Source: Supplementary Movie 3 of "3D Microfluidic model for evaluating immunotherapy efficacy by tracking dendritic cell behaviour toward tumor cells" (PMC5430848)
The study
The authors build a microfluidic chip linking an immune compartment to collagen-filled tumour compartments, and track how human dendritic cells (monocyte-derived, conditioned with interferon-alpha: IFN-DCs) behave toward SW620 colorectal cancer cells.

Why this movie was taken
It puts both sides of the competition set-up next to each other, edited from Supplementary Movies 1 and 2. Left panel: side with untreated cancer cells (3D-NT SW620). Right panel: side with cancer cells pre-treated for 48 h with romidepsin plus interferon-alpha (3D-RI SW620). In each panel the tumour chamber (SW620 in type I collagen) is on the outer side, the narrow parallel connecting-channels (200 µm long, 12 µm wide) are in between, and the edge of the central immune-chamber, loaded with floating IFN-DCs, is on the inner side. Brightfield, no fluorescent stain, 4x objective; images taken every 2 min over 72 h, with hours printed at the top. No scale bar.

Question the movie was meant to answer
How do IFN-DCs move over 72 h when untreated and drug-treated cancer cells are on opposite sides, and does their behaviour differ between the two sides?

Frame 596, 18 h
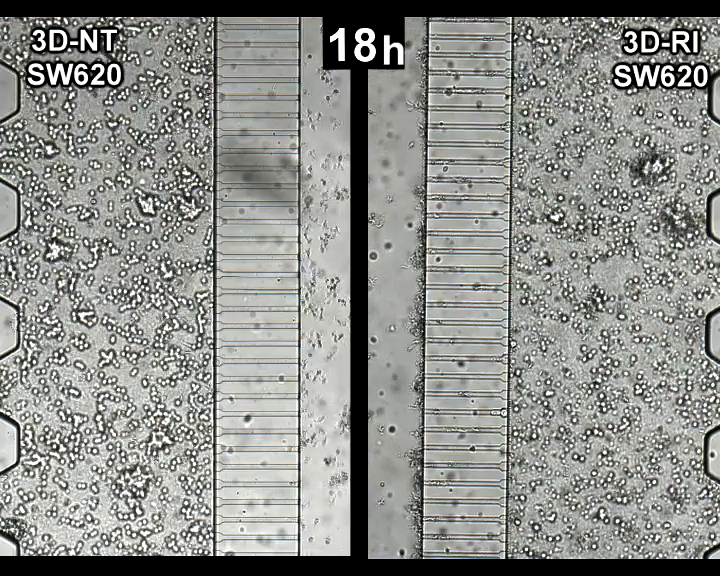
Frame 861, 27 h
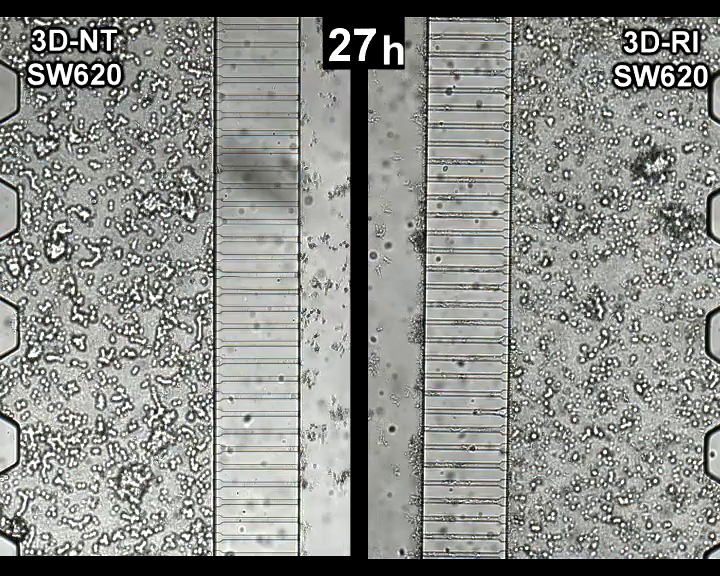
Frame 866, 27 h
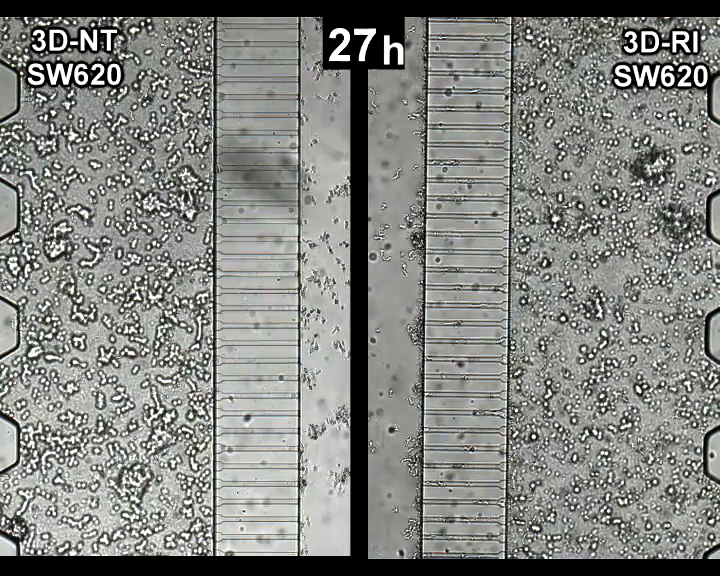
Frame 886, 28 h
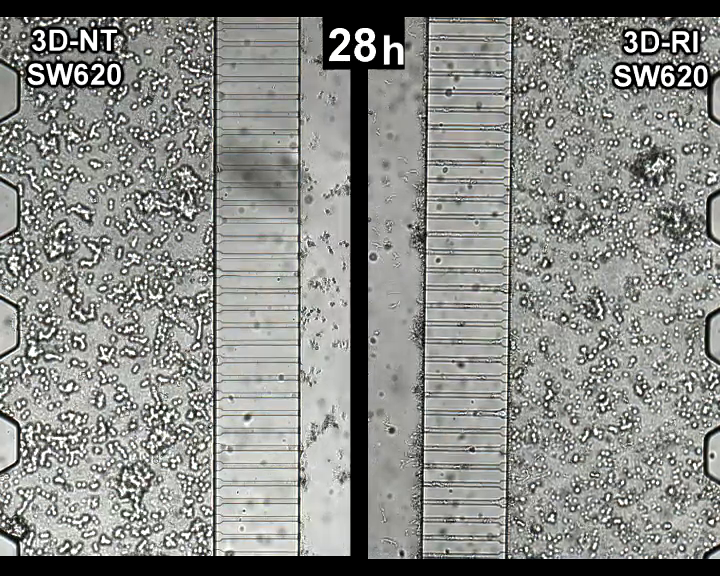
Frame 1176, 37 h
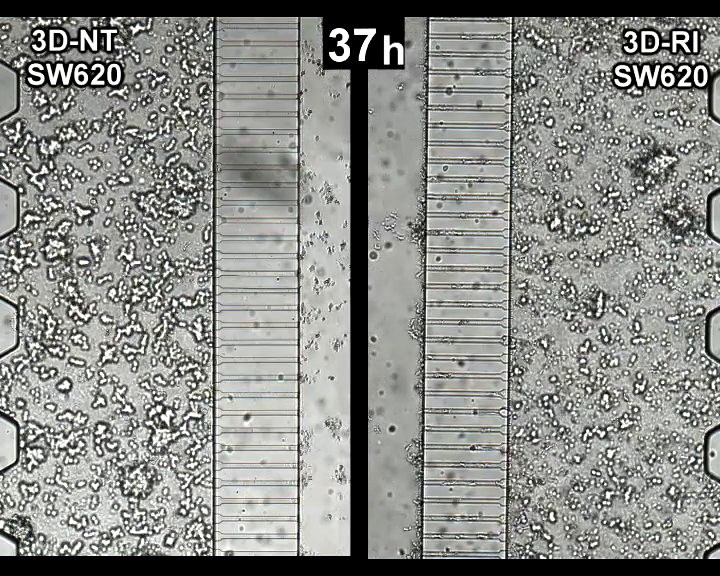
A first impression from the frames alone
Motile DCs crowd open channel entrances for about 50 h but almost never enter. Seen: untreated-side DCs elongate, regroup and, from about 18 h, crowd their wall at least as densely as on the treated side, yet their channels stay nearly empty to 72 h. Inference: weak attraction alone should still allow some chance entries by motile cells over two days. Near-zero entry suggests something stronger: a repulsive or stop signal from untreated SW620 cells, cell-cell adhesion that holds DCs in clusters, a need for a cue to start squeezing, or a physical barrier. This would change the reading from 'attracted to treated cells' to 'also held back from untreated cells'.

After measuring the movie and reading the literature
Dendritic cells do enter untreated-side channels, mostly early
In one experiment, immune cells next to untreated cancer cells crossed most of the open channels during the first day and seldom afterwards, so the nearly empty channels in still pictures are no evidence that untreated cancer cells hold them back.

The finding has two parts. The first, that dendritic cells gather along the wall on the untreated side, is real in this one experiment: textured area beside the wall climbs from 0.15 at half an hour to 0.55 by 19 h and stays near 0.5, while the treated side goes from 0.41 to 0.27.

The second, that these cells almost never enter, is wrong for the first day and right only afterwards. Kymographs show diagonal tracks from immune chamber to tumour. A path detector finds 53 forward hits between 3 and 24 h (39 at a strict threshold), then 7, then 3 of which two are doubtful; strips between channels give none. Hits occur in 23 of 25 channels, 17 strictly. A harsher detector with shared noise gives 25 entries in the first day, 3 in the second, 1 in the third, in 16 of 25 channels. So the pattern is robust, the absolute number is not. Crossings are visible by eye; they last about half an hour, which stills two hours apart miss.

Nor do the cells stay motile. Near-wall texture that persists over an hour above chance rises from 0.19 to 0.71 by 36-48 h. I first took this as the cause of the late fall. A test speaks against it as the whole cause: at 48-60 h persistence is similar on both sides, yet the treated side still shows 40 entry hits against 3, though many are cells wandering within channels. Also, entry per occupied wall area drops before most of the slowing. A weaker cue on the untreated side is needed as well.

The paper has the controls the first reader asked for. Collagen without cells receives about 10 dendritic cells, untreated cancer cells 56 to 68, treated 98 to 107 (Fig. 3). Medium from untreated cells draws more than plain medium. Untreated SW620 therefore attract, only less. The authors' manual untreated-side counts, about 54, 9 and 4 per day, match my full-path counts, and they plot the fall in speed.

Seen: open channels, early mostly forward crossings, late rarity, growing stillness. Untested: what causes the late rarity. Cluster adhesion, early loss of motile cells and a late arrest signal cannot be separated without a matrix-only time-lapse, but no repulsion is required. One caution: treated-side cells already lay at the entrances at the first frame, so part of the early difference is loading.

Low and falling untreated-side entry is already in the source paper; only late crowding of that wall, in one movie, is left. Interest is low.

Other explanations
(1) Repulsive or stop signal from untreated SW620: against - NT attracts more than empty matrix or plain medium and NT hits are mostly forward (63 to 3; only 49 to 30 at the loosest setting of). For - late NT entry is rare despite a dense wall, and RI cells of like persistence still move in channels. A signal arising after about 24 h is not excluded: about 10 percent.
(2) Physical barrier: against - forward hits in 23 of 25 channels (17 strict); two channels have long-lived mouth occupants. Accumulated cells partly blocking some mouths late was not tested: about 5 percent as main cause.
(3) Cell-cell adhesion in clusters: for - NT clusters keep place after about 30 h; against - clusters form on RI too. Contributor, about 25 percent (can coexist with the main reading); no blockade test.
(4) Need for a cue to start squeezing: matrix alone gets about 10 infiltrating DCs, NT 56-68, so a graded need fits the main reading; an all-or-none need does not.
(5) Unequal start: RI wall band 0.41 against NT 0.15 at 0.5 h. Inflates the early RI lead here; cannot explain late differences.
(6) Departure of the most motile cells early, leaving slow ones: compatible, not tested.
(7) Sampling and low contrast: explains why the first reader missed first-day NT transits.

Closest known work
Nearest: PMC5430848 (source, opened): same experiment, already counts low, non-zero and falling NT entry, with matrix and medium controls. What is left as new is only the late crowding of the NT wall in one movie. PMC5630614 (opened, passages): same chip type, human PBMC and chemotherapy-treated cancer cells; wild-type cells biased, FPR1-null cells walk without bias; differs in cell type and uses receptor loss. PMC8699733 (opened, passages): immature DCs move rapidly and persistently under confinement; no cancer cells. PMC3298529 (abstract only): tumour TGF-beta1 immobilises DCs, in mouse. PMC5821085 (abstract only): Dictyostelium chemorepulsion, remote.

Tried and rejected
Single-threshold channel occupancy: mixed with noise in the first 3 h; replaced by rolling-median kymographs with between-channel controls. Texture correlation: inflated by fixed dust; replaced by persistence above chance. Jumps near frames 69, 865, 1729: registered; breaks set at 865 and 1729; no duplicate frames. Explanation 'movement loss alone': tested against RI at like persistence and rejected as sufficient. RI path hits are not cell counts, because wandering cells are counted repeatedly. A check returned nothing and was rerun as 41 and 42.

